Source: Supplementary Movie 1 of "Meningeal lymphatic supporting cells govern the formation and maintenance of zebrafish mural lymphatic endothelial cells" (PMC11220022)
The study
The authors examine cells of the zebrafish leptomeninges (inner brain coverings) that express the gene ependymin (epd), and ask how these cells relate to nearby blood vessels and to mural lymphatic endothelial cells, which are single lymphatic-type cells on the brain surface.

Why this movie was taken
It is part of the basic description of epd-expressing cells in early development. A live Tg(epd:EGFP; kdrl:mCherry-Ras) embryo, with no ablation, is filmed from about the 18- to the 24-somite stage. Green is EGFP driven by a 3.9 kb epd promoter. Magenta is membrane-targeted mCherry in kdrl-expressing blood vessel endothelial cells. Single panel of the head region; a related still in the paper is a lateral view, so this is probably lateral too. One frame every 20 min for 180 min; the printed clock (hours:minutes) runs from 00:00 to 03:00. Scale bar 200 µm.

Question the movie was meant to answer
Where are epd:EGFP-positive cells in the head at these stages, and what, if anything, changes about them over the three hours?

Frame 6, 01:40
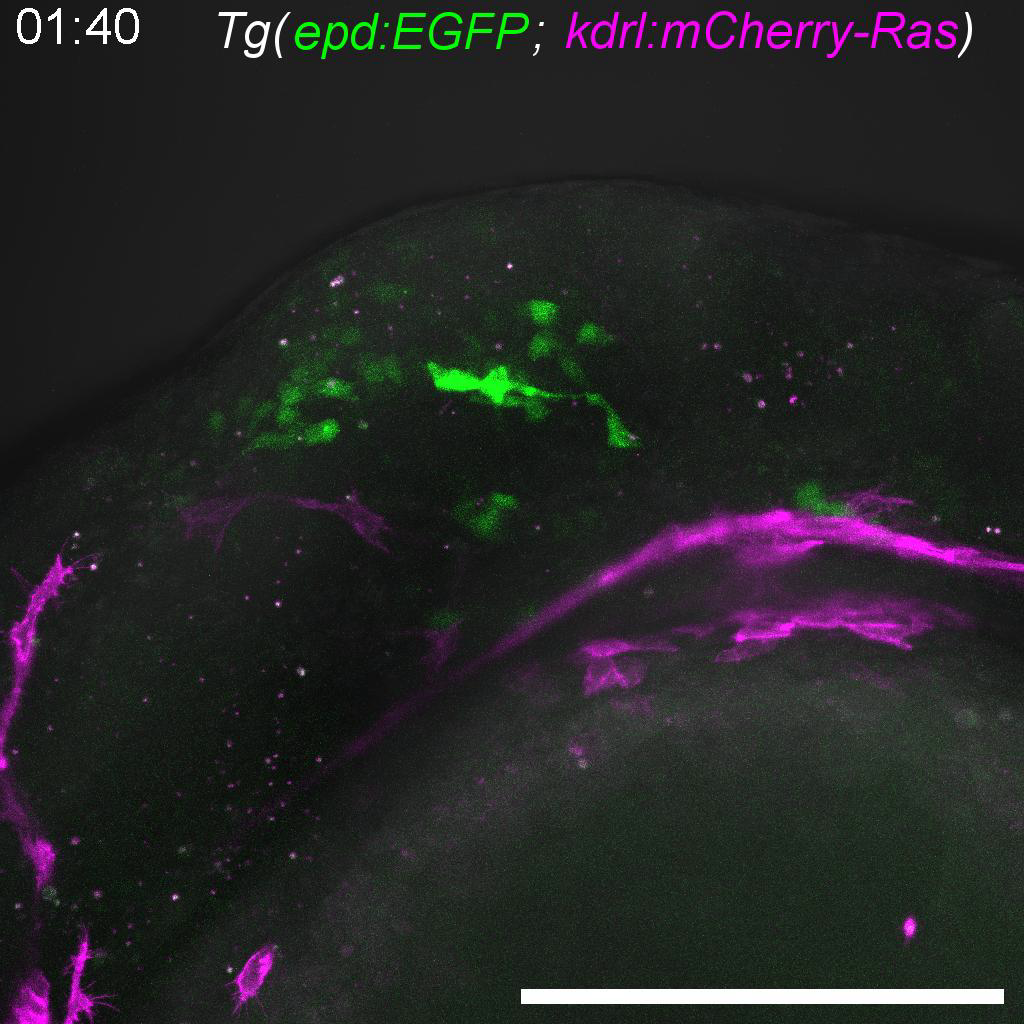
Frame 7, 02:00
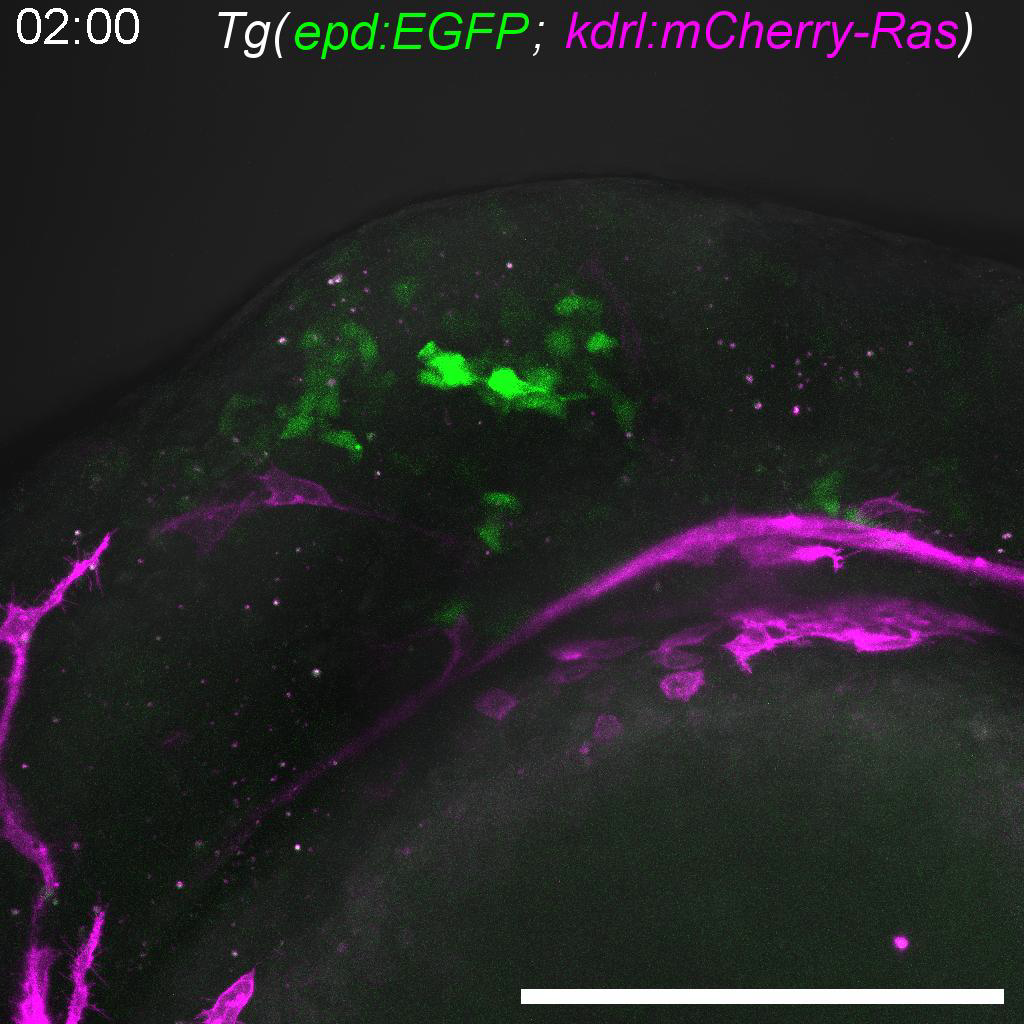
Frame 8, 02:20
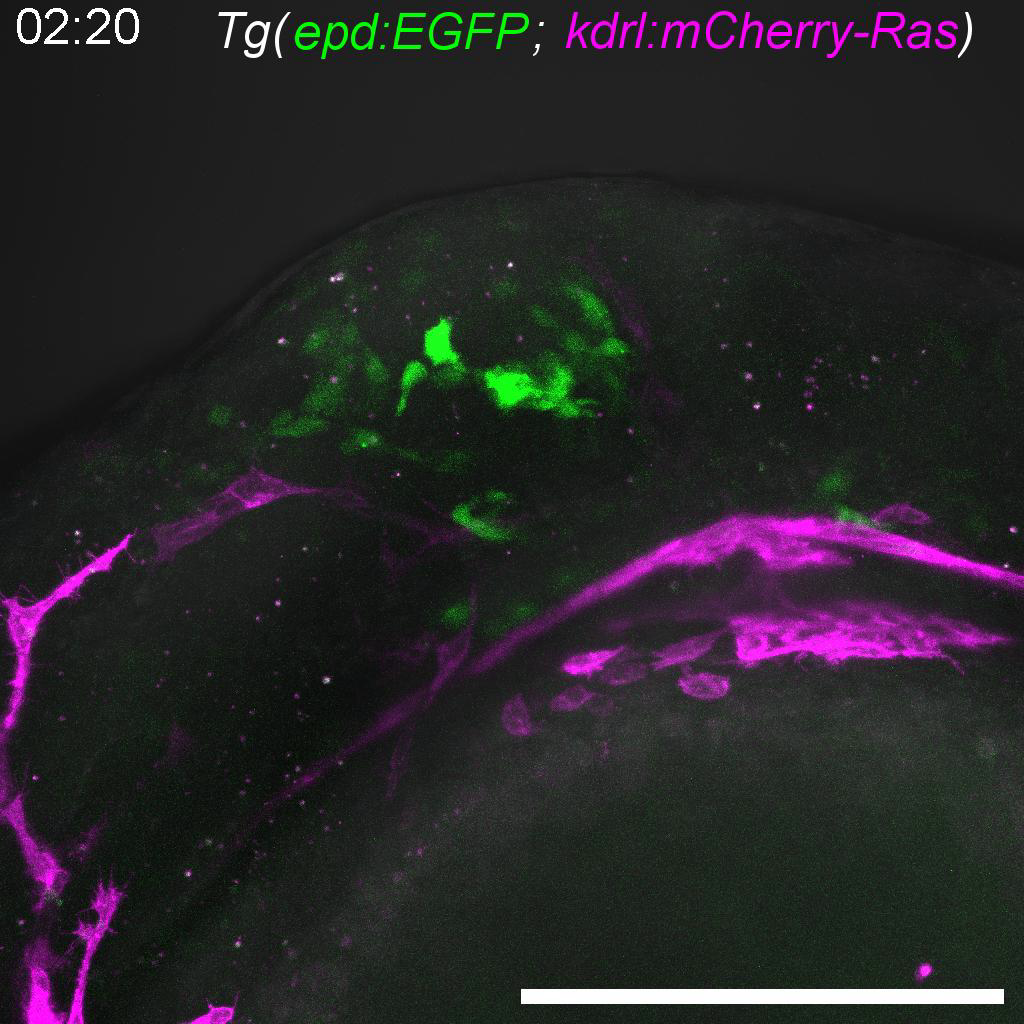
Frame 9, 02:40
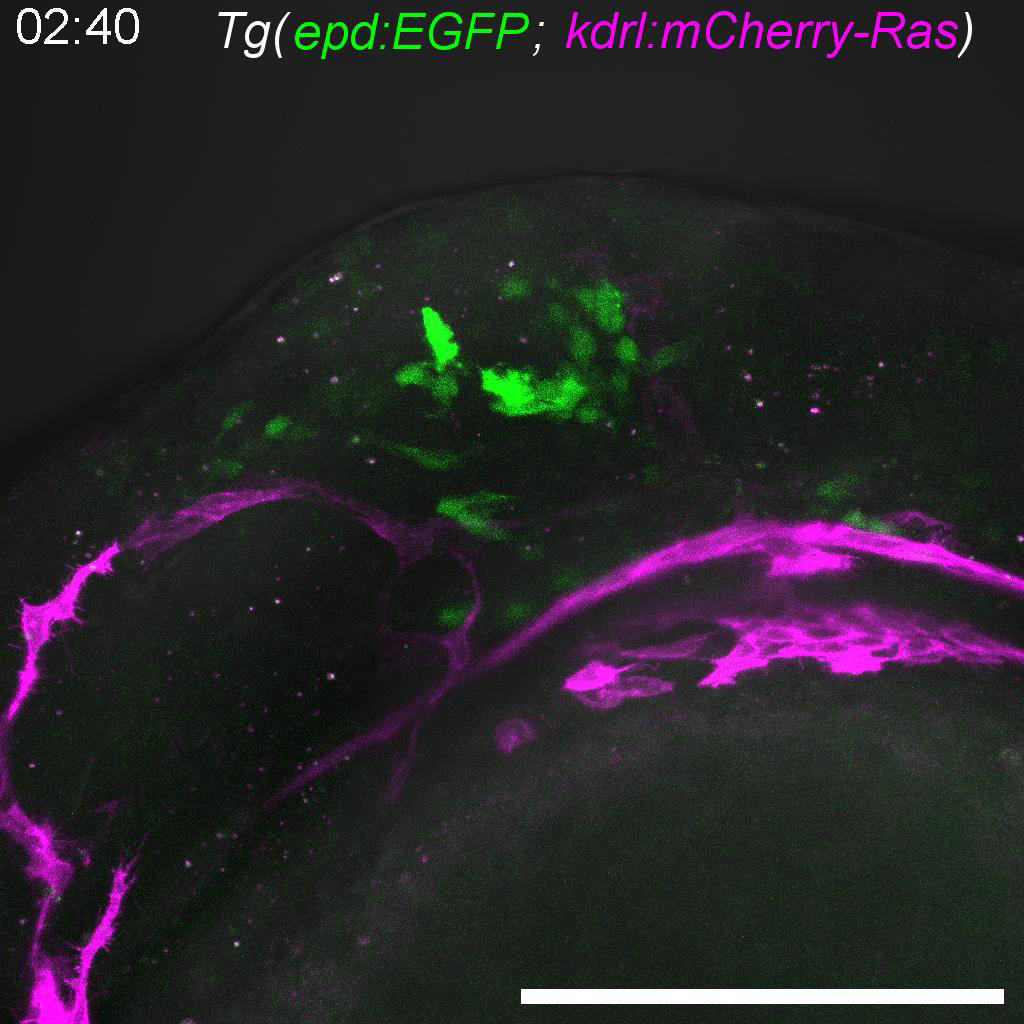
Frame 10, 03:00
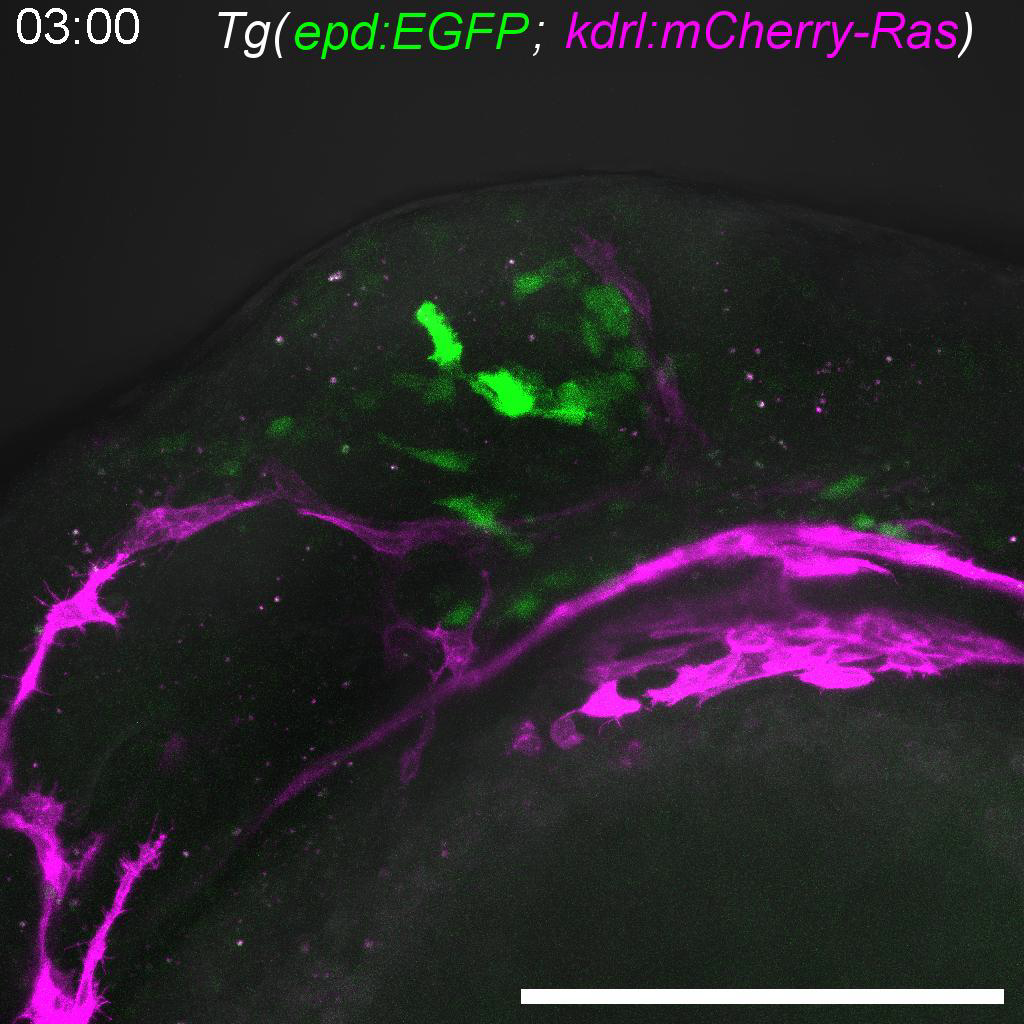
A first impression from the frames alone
A dorsal endothelial strand appears along the rear edge of epd cells that were already there. Seen in frames: the dorsal epd cells are present by 01:40. A very faint kdrl-positive strand first shows behind them at 02:00 and is a thick cord by 03:00, lying mostly within about 10 µm of epd cells in projection. Inference: epd cells could guide or stabilise the first dorsal brain vessel hours before any meninx is recognised. Alternatively, both could follow one tissue groove or matrix boundary, or the strand could have risen into focus. This order, epd cells first and vessel second, bears directly on how epd cells relate to vessels.

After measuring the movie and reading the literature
First dorsal brain vessel appears beside ependymin-reporter cells
In one zebrafish embryo, an early vein-like strand becomes visible over the brain just behind a patch of ependymin-reporter cells that lit up a little earlier, but with one embryo, a flat image and a vessel label that may switch on late, the movie cannot show whether either one guides the other.

What cannot be tested comes first: one embryo is shown, in projection, with no depth, no angioblast label and no ablation before 48 hpf. Cause is therefore untested.

What is seen. One kdrl-reporter strand in one embryo is undetected in 6 of 6 frames before 02:00 and present in 4 of 4 after, growing from 86 to 1009 um2 with changing tips and outline. Drift does not explain it; dot brightness is steady, although dot count and background texture rise, so a small focus shift remains possible. The strand lies along the rear of the dorsal epd:EGFP group: median gap 8.5-10 um, against 33-41 um for shifted copies, p = 0.01-0.08 depending on frame and mask. About two thirds lies within 10 um at first and half by the end.

The order is real as label timing. Green is visible first, and part of the epd edge was already about 10 um from the later strand at 01:40, though the upper part was not. The epd front then kept approaching, by movement or by new cells lighting up, and a green cell crosses the strand by the end. The strand is first seen dorsally, 72 um from the labelled ventral vessel. Published imaging found midbrain angioblasts without flk1 signal at 18 somites, and a branch later extending dorsally to the midline. I therefore favour the ordinary early vein with late reporter onset, sharing a path with epd:EGFP cells. Identity, lag and shared path are inference, and the dorsal-first appearance fits the published branch extension poorly.

Guidance stays possible. In its favour, the hind tip of the vessel along the eye also arrives beside an epd cell already there (6.5-8.5 um). Against it, the rest of that vessel forms a median of 15-46 um from epd cells, and the authors report no pro-angiogenic factors in epd cells, though at later stages.

The paper mentions only the appearance and increase of epd cells here. Its figures show epd cells around vessels from 5 dpf, and normal vein size after later ablation. The authors say early vascular development was not studied. An independent epd line first detects expression at 54-60 hpf, so the lineage of these early cells is open. No other movie can test this; one was opened.

What is left as new is an apposition at an earlier stage, in one embryo: a new case of a known association. Decisive tests: 3D stacks, an etv2 reporter, and epd-cell removal before 20 somites.

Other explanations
1. epd cells guide or stabilise the strand: about 0.15. For: epd:EGFP visible first; closeness beyond most shifted positions (p 0.01-0.08); part of the epd edge already about 10 um away at 01:40. Also, the hind tip of the eye-edge vessel, new from frame 8, lies a median of 6.5-8.5 um (minimum about 1 um) from a ventral epd cell that was there earlier. So 2 of 2 new vessel parts behind the eye lie near epd cells. Against: the rest of the eye-edge vessel forms a median of 15-46 um away, with 0 of it within 10 um in frames 5-6; the main ventral vessel is labelled in frame 1; the authors found no pro-angiogenic factors in epd cells at 55 hpf/5 dpf, a later stage. Not excluded.
2. Vessel attracts epd cells or switches epd on: about 0.13. For: the epd front approaches the strand's position, by movement or by new cells lighting up (not separated), and one cell lies on the strand in frames 9-10. Against: most epd cells are visible before the strand.
3. Focus or projection from another plane: about 0.08. For: no z data; dot count and texture rise in frames 7-10. Against: strand grows and changes shape, dots do not brighten.
4. Bleed-through, compression or non-endothelial signal: about 0.04. Against: the early strand lies outside green cells with its own shape.

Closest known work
Nearest: PMC5405983 (opened in passages): flk1 imaging from 18 somites; the midbrain venous cluster is reporter-negative but etv2-positive at 18 somites, and later sends a branch dorsally to the midline. Same: stage, region, dorsal vein. Differs: no epd cells. What is left as new: only the projected apposition of an early epd:EGFP group to that vein, in one embryo.
PMC4406013 (opened in passages): eye-edge vessel grows at 20 hpf (22 somites). Same: neighbouring vessel. Differs: passages read show no dorsal strand or epd cells.
PMC13078597 (opened in passages): middle cerebral vein cells traced from 43 hpf; probably the same vein, later.
PMC12047863 (opened in passages): independent 5 kb epd lines; cell bodies align with meningeal vessels at 5 dpf; expression first noted at 54-60 hpf in the ventral-lateral head, then cells move dorsally. Same: epd-vessel association. Differs: onset over a day later, so whether the 18-24 ss cells are the later meningeal lineage is doubtful.
PMC7644104 (abstract only): sclerotome-derived perivascular fibroblasts emerge early and stabilise vessels; different cells.

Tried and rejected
Drift or a gain jump as the cause: rejected; a small focus change is not fully excluded. Strand visible before frame 7: only about 1.2 sd in frame 6, not counted. A first epd mask included yolk and background green (about 160,000 px) and its shift null was uninformative (0.64-0.68); replaced by a tight mask with non-overlapping shifts. My first statement that the epd edge had not reached the strand's place beforehand was too strong: part of it was about 10 um away at 01:40. My first statement that the eye-edge vessel forms away from epd cells was too broad: its hind tip reaches one. Growth up from the ventral vessel: not seen (72 um gap), but a dim link is possible. Ten literature searches (nine queries listed, no further run) found no report of this pairing at this stage.

